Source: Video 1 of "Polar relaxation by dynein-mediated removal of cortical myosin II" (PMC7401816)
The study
The authors film one-cell-stage C. elegans embryos to ask how the astral microtubules and the motor dynein affect myosin II at the cell cortex, and how this relates to cleavage furrow formation.

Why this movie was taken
It is part of the basic description of myosin II dynamics in wild-type embryos, here in metaphase; companion movies cover other mitotic stages. Non-muscle myosin II is tagged with GFP at its own gene (NMY-2::GFP) and shown in grey, brighter where there is more signal. The paper says the signal is found at the cell cortex and on the spindle, and that chromosomes appear as dark zones. The embryo, inside its eggshell, is stuck to a coverglass without being flattened, at about 21 °C. Spinning disk confocal, a section about 2 µm thick at the embryo midplane (five slices, 0.5 µm apart), about 0.83 s per frame; the printed clock runs from 0 to 59 s. Single panel, scale bar 10 µm. Which end is anterior is not labelled.

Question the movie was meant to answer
How does myosin II signal in the cytoplasm behave during metaphase, and does it move in any particular way?

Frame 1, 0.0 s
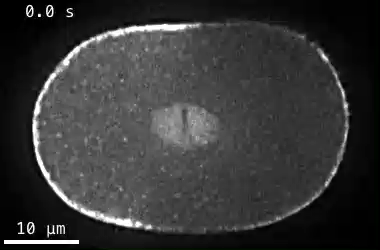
This one-cell *C. elegans* embryo is preparing to divide asymmetrically. Non-muscle myosin II (NMY-2) pulls on actin at the cortex, first to polarise the zygote and later to constrict the furrow. The spindle's asters send microtubules toward that cortex, where anchored dynein is known to pull on them and position the spindle. Dynein can also carry cargo toward the centrosomes, so the experiment asks whether these two elements also influence where myosin goes. This movie sets the wild-type metaphase baseline, in particular whether cytoplasmic myosin moves in a directed way.

The cell is in metaphase: chromosomes exclude NMY-2::GFP as a thin dark plate across the myosin-enriched spindle, which lies near the cell centre along the long axis. The cortex is polarised, with a thick myosin cap over one half ending near mid-cell, weak signal along the opposite flanks and a moderate layer at the far pole. From known zygote polarity, the capped half is probably anterior. Small myosin puncta fill the cytoplasm, seemingly more densely on that side. They could be myosin clusters or filaments, perhaps released from the cortex, but one frame cannot show their origin or motion. No furrow has formed.

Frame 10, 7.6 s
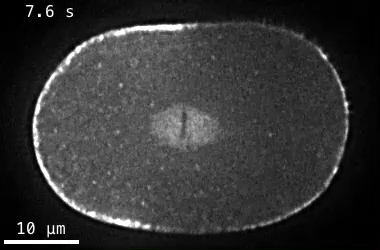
The embryo holds in metaphase: the chromosomes still form one narrow plate, and the spindle neither lengthens nor shifts noticeably. The cortical myosin cap keeps its polarised extent, with no furrow or new equatorial accumulation.

The cytoplasmic myosin behaves as discrete, lasting particles. One bright punctum between the spindle and the capped cortex can be followed throughout; it jitters and drifts only about 0.7 µm, mostly toward the long axis. Another, on the far side of the spindle, moves even less, and slightly away from it. Such small, uncoordinated displacements fit diffusion or gentle cytoplasmic drift in a crowded cytoplasm. Sustained dynein runs in other systems are often near 1 µm/s, so these two are probably not being carried that way, although slow or intermittent transport remains possible. Their persistence over seconds favours multimolecular clusters or vesicle-associated myosin over single molecules. Fainter puncta cannot be followed reliably because image texture changes between frames, and some may leave the thin section.

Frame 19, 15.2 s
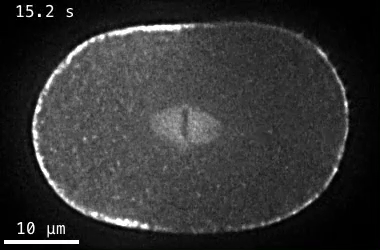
The embryo stays in metaphase. The chromosomes hold a single plate, the spindle neither elongates nor shifts beyond frame-to-frame jitter, and cortical myosin keeps its polarised pattern without an equatorial build-up. Nothing suggests that anaphase signalling has begun to reorganise the cortex.

Individual myosin particles differ in how long they stay visible. One bright punctum off the long axis on the capped side fades from view between about 8.4 and 10.1 s, without any visible run to the spindle or cortex. It probably left the thin section, though disassembly is possible. The punctum beyond the far spindle pole persists, dimmer, within roughly 0.3 µm of its earlier position. Late in the interval, two neighbouring puncta on the capped side shift together by about 0.4 µm toward the spindle. A shared shift could reflect local flow or slow transport, but it is too brief to separate from random motion. No population-wide movement toward the centrosomes is evident so far.

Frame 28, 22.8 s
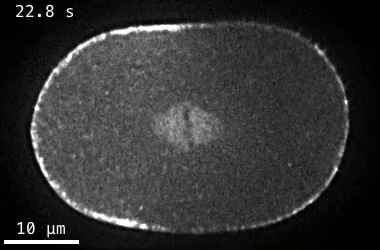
The cell remains in metaphase. The chromosomes still form one plate, now slightly tilted across the spindle, and the spindle has not elongated. Near 17 s the plate and spindle together step about 0.3 to 0.4 µm away from the capped side and stay there. Fluctuating pulls from the two asters would fit, but the step is small. The cap keeps its extent, yet its myosin signal is roughly a tenth below the start and the far pole has lost slightly more, so cortical myosin may be starting to thin; bleaching could contribute.

Cytoplasmic myosin particles still differ in their motion. One punctum on the capped side, between the cortex and the spindle, creeps about 0.5 µm from 16.9 to 22.8 s, inward and roughly toward the spindle, at about 0.1 µm/s. Its steps share a direction, so slow drift toward the aster is possible, through cytoplasmic flow or intermittent dynein transport. Yet the brighter of the close pair nearer the capped pole moves only about 0.3 µm, so this is not shared inward movement.

Two bright puncta stand out near one edge of the cap at 21.9 s, and only one is clear by 22.8 s. They may have detached from the cortex, but no detachment is seen and entry into the section is equally possible.

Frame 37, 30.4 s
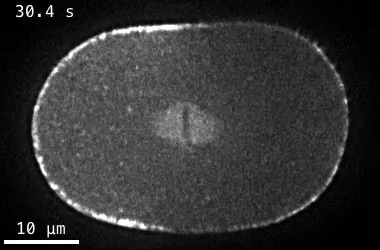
The cell stays in metaphase. The spindle has not lengthened, and the chromosome plate stands straighter across the spindle axis from about 27 s, when plate and spindle also return about 0.2 µm toward the capped side. That back-and-forth fits mild spindle fluctuation or small chromosome adjustments, not the start of segregation.

The myosin cap keeps its extent but is losing signal: about 15% below the start, and the far pole about 20% below, while the diffuse cytoplasmic signal has fallen only about 6%. Bleaching alone should not spare the cytoplasm so strongly, so myosin is probably leaving the cortex. Trackable cytoplasmic particles are also fewer, about 22 per frame against 30 in the first seconds.

The particle that crept inward before 22.8 s now goes back, moving about 0.6 µm away from the long axis toward the lateral cortex at under 0.1 µm/s. One particle reversing its course looks like a random walk and weakens the idea of inward transport. It peaks in brightness near 29 s and then dims, probably through motion in depth.

The punctum near the cap edge moves about 0.7 µm, mostly along the cortex toward mid-cell, before fading after 27.8 s. It neither rejoins the cortex nor visibly runs to the aster, so its origin remains unresolved.

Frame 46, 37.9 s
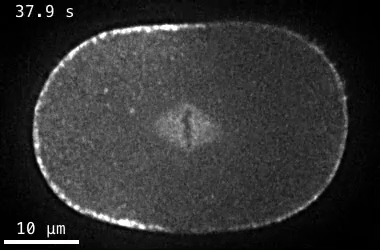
The cell is still in metaphase. The chromosomes remain a single plate, now bent rather than straight, and the myosin-filled spindle looks about half a micrometre shorter than at the start. Both would fit a spindle tipping slightly in depth, with small chromosome adjustments an alternative for the bend. No gap opens between sisters, so segregation has not begun. Cortical myosin keeps its polarised cap without an equatorial build-up, but continues to weaken: the cap is about a fifth and the far pole about a third below the start.

The clearest cytoplasmic myosin particle, on the capped side near the spindle, first wanders about 0.3 µm away from the long axis, then from about 34 s returns by a similar amount and edges slightly toward the spindle. A second particle, closer to the capped cortex, is the one that crept in and then back out earlier; it brightens again by 37.1 s, probably from better focus, and moves only about 0.3 µm. Both keep reversing over small distances, which fits random motion better than transport; intermittent dynein pulling is not excluded.

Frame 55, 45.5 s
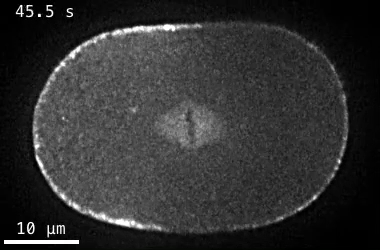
The spindle is moving off-centre, away from the myosin cap, while the cell is still in metaphase. The single chromosome plate travels about 0.5 µm in this interval, the myosin-enriched spindle goes with it and the cell outline stays put, so this exceeds jitter. In this zygote, cortical dynein is known to start pulling the spindle posteriorly late in metaphase, before anaphase (PMC5071606), which fits if the cap marks the anterior; no forces are seen here. The plate is less bent than at 37.9 s and tilted by 45.5 s, with no gap between sisters.

The cap keeps its extent but has lost about 30% of its signal. Trackable cytoplasmic particles are down to about 16 per frame, roughly half the starting number, so fewer detectable particles remain in the cytoplasm as the cortex thins.

The particle nearest the spindle does not continue toward the long axis. It shifts only about 0.3 µm along the axis toward the spindle and, since the spindle itself is retreating, comes no closer to it. It lies only a few micrometres from the spindle pole, where astral microtubules should be dense, which argues against active transport. The second particle fades between 38.8 and about 41 s without a visible run. A small bright punctum is clear near the capped pole by 45.5 s, already a few micrometres inside the cortex, so its origin is unknown.

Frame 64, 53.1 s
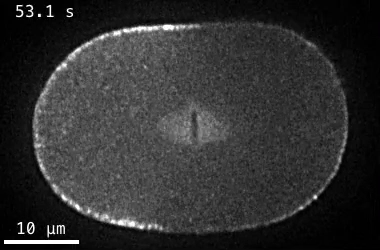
The spindle continues the off-centre displacement that will make this division unequal. The chromosome plate moves about another 0.5 µm away from the capped side in mostly cumulative steps, the myosin-enriched spindle shifts with it, and the cell outline stays put. The plate straightens without splitting, and the spindle only regains the length it had earlier in the movie, so this is still metaphase.

The cap keeps its extent and its polarity but is now over a third weaker than at the start, and the far pole nearly half. There is still no equatorial build-up, so cortical myosin is thinning rather than being gathered for a furrow.

Cytoplasmic myosin does not share an obvious directed motion, and trackable particles are down to about 12 per frame, very few of them in the far half. The particle near the spindle stays within about 0.4 µm, then fades by 53.1 s; the small one near the capped pole is lost by 47.2 s. Another, nearer the lateral cortex, brightens almost in place by 53.1 s, fitting movement through the section's depth, though assembly is possible.

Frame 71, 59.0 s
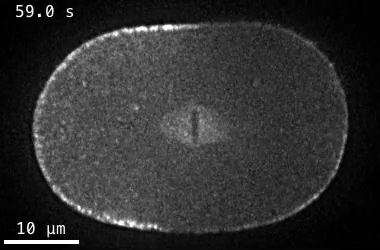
The cell ends the movie in metaphase. The spindle pauses in its displacement: the plate, still single, stays within about 0.2 µm of its 53.1 s position and the spindle does not elongate. It holds the ground gained rather than springing back, so the earlier displacement stands, with a pause of a few seconds.

The cap keeps its extent, with no equatorial build-up, but it has lost about 40% of its starting signal and the far pole about half, against about 10% for the diffuse cytoplasm. Cytoplasmic particles stay sparse. Myosin filaments may be disassembling both at the cortex and in the cytoplasm as the cell nears anaphase, though GFP brightness alone cannot tell disassembly from loss of smaller clusters below detection.

The particle near the lateral cortex is lost by 54.0 s without a visible run, probably out of the section. Another, between the capped cortex and the spindle, stays within about 0.4 µm from 55.6 to 59.0 s. A particle closer to the spindle brightens by 59.0 s almost exactly where the earlier near-spindle particle faded, so it is probably the same one coming back into focus. Across the minute the tracked particles show no net motion toward the spindle poles, so nothing indicates directed transport in metaphase; brief or rare runs could still escape this thin section.

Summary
This zygote stays in metaphase for the full 59 s. Chromosomes form a single myosin-excluding plate in a myosin-enriched spindle. Cortical NMY-2 forms a cap over one half, probably anterior from known zygote polarity, with a thinner layer at the opposite pole. No furrow or equatorial build-up appears.

Two things change. First, myosin structures thin out: the cap keeps its extent but loses about 40% of its signal, the far pole about half, and trackable cytoplasmic particles fall from about 30 to 12 per frame. The diffuse cytoplasm dims only about 10%, so bleaching alone is unlikely to explain the loss. In the companion movie running into anaphase, the cap holds steady through most of prometaphase and then weakens, and particles become scarce, over the last minute before segregation. Second, the spindle moves off-centre. After a small back-and-forth excursion between 17 and 30 s, the plate and spindle shift about 1.1 µm away from the cap from about 36 to 53 s, then pause. Late-metaphase displacement driven by cortical dynein is known in this zygote (PMC5071606) and is the likely cause; this movie shows no forces.

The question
Cytoplasmic myosin is a diffuse pool plus discrete particles, most of them in the capped half. The particles move randomly, with no common direction. Over 107 tracks the mean drift toward the nearer spindle pole is indistinguishable from zero (0.002 ± 0.006 µm/s, mean ± standard error), and about half the tracks end closer to it and half farther away. Mean squared displacement rises in proportion to time, as in diffusion, to about 0.3 µm² in 6.7 s. One particle creeps inward (16.9–22.8 s), back out (22.8–30.4 s) and then hovers until it fades, a random walk in miniature. The same measurement on the anaphase companion finds what directed motion looks like: displacement grows much faster than time, with runs of 3–4 µm toward the spindle poles, one at about 0.3 µm/s. Thus astral microtubules and dynein do not visibly carry myosin particles in metaphase, although dynein moves early endosomes toward the centrosomes in this zygote even before the nuclear envelope breaks down (PMC5552355). Rare or brief runs, and particles too faint for this compressed file, are not excluded.

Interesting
1. Cortical myosin and cytoplasmic particles decline together late in metaphase. A shared change in filament assembly, under cell-cycle control, could remove both; or particles could come from the cortex and dwindle as it empties. I am confident of the decline, not its cause. Test: hold cells in metaphase and ask whether the loss stops, and measure fluorescence recovery at the cortex.

2. The capped-half cytoplasm is about 1.6 times brighter throughout. Polarity cues might regulate soluble myosin or its clustering there, or cortical exchange might feed it. The difference is clear, its cause uncertain, and stray cortical light could contribute. Test: compare free GFP, measure fluorescence recovery in both halves, and repeat in PAR mutants.

3. The cap ends farther from its pole on one flank than the other, by about 5–6 µm, and this offset persists. The polarity boundary may be tilted relative to the long axis, or the section may cut it obliquely. I am confident of the offset, not its meaning. Test: image full volumes with a PAR marker and ask whether the later furrow is tilted.

4. The spindle shifts away from the cap from about 36 s while still in metaphase. Unequal cortical pulling probably starts before segregation; the companion movie also shows displacement in the last 20 s or so before anaphase. I am confident of the shift, less of the cause. Test: track labelled centrosomes through anaphase with GPR-1/2 depletion or laser cuts to the asters.

